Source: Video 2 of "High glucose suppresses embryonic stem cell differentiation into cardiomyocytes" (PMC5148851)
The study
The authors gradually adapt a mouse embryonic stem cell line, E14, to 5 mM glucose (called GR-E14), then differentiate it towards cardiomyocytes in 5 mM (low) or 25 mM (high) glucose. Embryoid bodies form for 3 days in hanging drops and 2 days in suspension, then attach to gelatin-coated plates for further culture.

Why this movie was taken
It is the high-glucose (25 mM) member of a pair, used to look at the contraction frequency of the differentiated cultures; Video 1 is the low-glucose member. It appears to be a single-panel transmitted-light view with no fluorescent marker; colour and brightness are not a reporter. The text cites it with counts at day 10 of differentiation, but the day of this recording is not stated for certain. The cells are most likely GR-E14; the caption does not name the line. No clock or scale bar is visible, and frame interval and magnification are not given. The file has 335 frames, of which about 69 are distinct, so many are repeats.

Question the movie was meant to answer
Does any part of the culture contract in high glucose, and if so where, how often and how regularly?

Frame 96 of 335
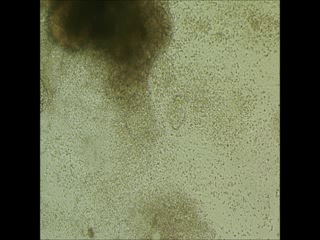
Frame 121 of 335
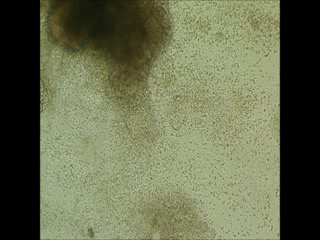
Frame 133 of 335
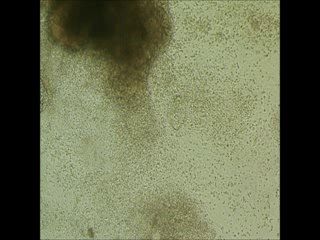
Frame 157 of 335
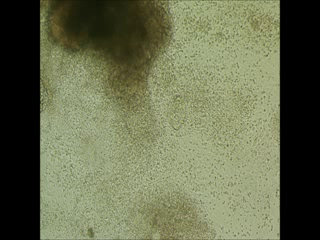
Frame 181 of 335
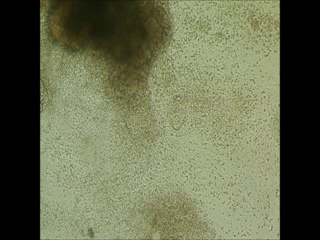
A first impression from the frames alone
One small patch beats as a complete twitch but fires very rarely, with nearly the same stroke each time. The movie shows two strokes, with onsets near frames 92 and 280. Each draws the lower tip toward the neck by about 2% of the oval's length and then recoils. Established knowledge: contraction, relaxation and pacemaking are separable parts of cardiomyocyte function. Inference: force and relaxation look intact while triggering is rare, so any effect of high glucose here would more probably lie in pacemaking, cell number or electrical loading than in the sarcomeres. One field cannot attribute it to glucose.

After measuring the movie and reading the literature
Rare but repeatable heart-cell twitches in high glucose
In the high-glucose movie one small patch twitches twice with nearly the same stroke and a long still gap, but a patch in the low-glucose movie twitches just as rarely, and the paper already reports slower beating and rarer, similarly tall calcium signals in high glucose.

The tests that would decide the interpretation, pacing, calcium imaging of this patch and matched-rate counts over many cultures, cannot be run from these files. What can be judged is the motion.

The reader saw a real event: two strokes of one patch in one high-glucose movie. They begin at frames 93 and 280. Five of five control boxes stay still. The two displacement maps are almost the same (r = 0.97) and peak sizes agree within a few per cent. Between them no beat occurs, only a fading tail of the first. Whole-image refresh frames show both strokes, so compression did not create them.

Three details need correcting. The displacement is about 1-2% of the oval depending on the method, and is not shortening. Compression lies mostly at the oval's left side, so the oval may be partly pulled. Full recoil is seen in one of two strokes, because the file nearly freezes after frame 302. The dark body is too dark to test.

The low-glucose movie limits the conclusion. It holds four patches. Two beat about every 41 frames, one every 48-79, and one only once in 227 frames. All three that repeat do so with stroke strength varying 1-9%. Constant strokes are therefore usual here, and one of four low-glucose patches fires as rarely.

The interpretation is partly supported. A constant stroke with a silent gap fits a patch limited by triggering. Three results go against the rest. The twitch is wide, 16 frames at half height in both strokes against 3-10 in low-glucose patches, so 'relaxation intact' is doubtful; rate, patch size and unknown clocks confound this. Fig 4 shows strongly reduced TNNT2 in high glucose, so the contractile machinery, or the number of cells carrying it, cannot be set aside. And equal strokes do not measure force. Block from a hidden pacemaker also remains possible.

The source paper already carries the main message. Fig 2g plots lower contraction frequency. Fig 5f,g show fewer, irregular calcium signals of similar height. The authors point to lower HCN1 and KCN1 with unchanged SERCA2A and RYR2. Others show that pacemaker current sets beat rate in mouse ES-cell cardiomyocytes (PMC4575154) and that firing varies by region in iPS-cell clusters (PMC4710702).

What is left is small: stroke constancy and width in one patch, and a caution that one low-glucose field spans nearly the same range of rhythms as the pair of videos.

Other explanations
1. Compression, focus, stage or splice artefact: about 2%. 5 of 5 controls are still and independent refresh frames show both strokes.
2. Oval partly towed by tissue beside it: about 40%, since compression lies at its left edge. A non-cardiac source: about 5%.
3. Intermittent block: a pacemaker elsewhere fires more often and only some beats reach the patch: about 20%. The dark body, the likeliest hiding place, is untestable.
4. Calcium transients without visible shortening in the gap: about 10%. Untested; Fig 5 does not pair calcium with motion.
5. Fewer cardiomyocytes, so a small isolated island with a weak pacemaker: about 40%, overlapping the main explanation. Fig 4b,c shows very few TNNT2-positive cells in high glucose.
6. Contraction and relaxation themselves slowed: about 25%. Two strokes are wide, but this is confounded by rate, patch size and an unknown frame interval.
7. High glucose directly slows this patch: cannot tell. Group means agree; 1 of 4 low-glucose patches is equally rare.

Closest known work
NEAREST, PMC5148851 (source; all figures and text passages opened): same movie and system, lower contraction and calcium frequency in high glucose, pacemaker-channel reading. Left as new: only stroke constancy and width in 1 patch, and the spread of rhythms within 1 low-glucose field.
PMC4575154 (opened passages): mouse ES-cell cardiomyocytes beat at 43 per minute and at 87 with extra HCN4, slowed by ivabradine. Same: pacemaker current sets rate. Differs: no glucose contrast, no stroke measure.
PMC4710702 (opened passages): human iPS-cell cardiomyocyte clusters vary in regional calcium synchrony, inter-spike interval and regularity, and some become quiescent. Same: patchy, irregular firing. Differs: human cells, calcium, culture age.
PMC6773847 (opened passages): beat-rate variability on electrode arrays; electrical, drug study.
PMC8178324 (abstract only): beating intervals in clusters. PMC7511828 (abstract only): rate dependence of contraction and relaxation motion.

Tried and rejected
Codec artefact: rejected with refresh frames only. Small beats in the gap: none; the same projection method recovers 17 beats in Video 1, one cut off by the end of the file. Stroke constancy as a high-glucose feature: rejected, since root-mean-square stroke strength varies 3% over 2 high-glucose strokes and 1%, 5% and 9% over 3, 6 and 6 low-glucose beats. Absolute beats per minute: rejected, since the decoded data carry no clock; if Video 1's fast patches matched the paper's low-glucose mean, this patch would run near 6 per minute, but that assumes equal clocks. Phase correlation underestimates motion in Video 1's main patch, so template projection was used and absolute stroke size is not compared between movies. Other beating areas: none in five bright regions; dark body untestable.

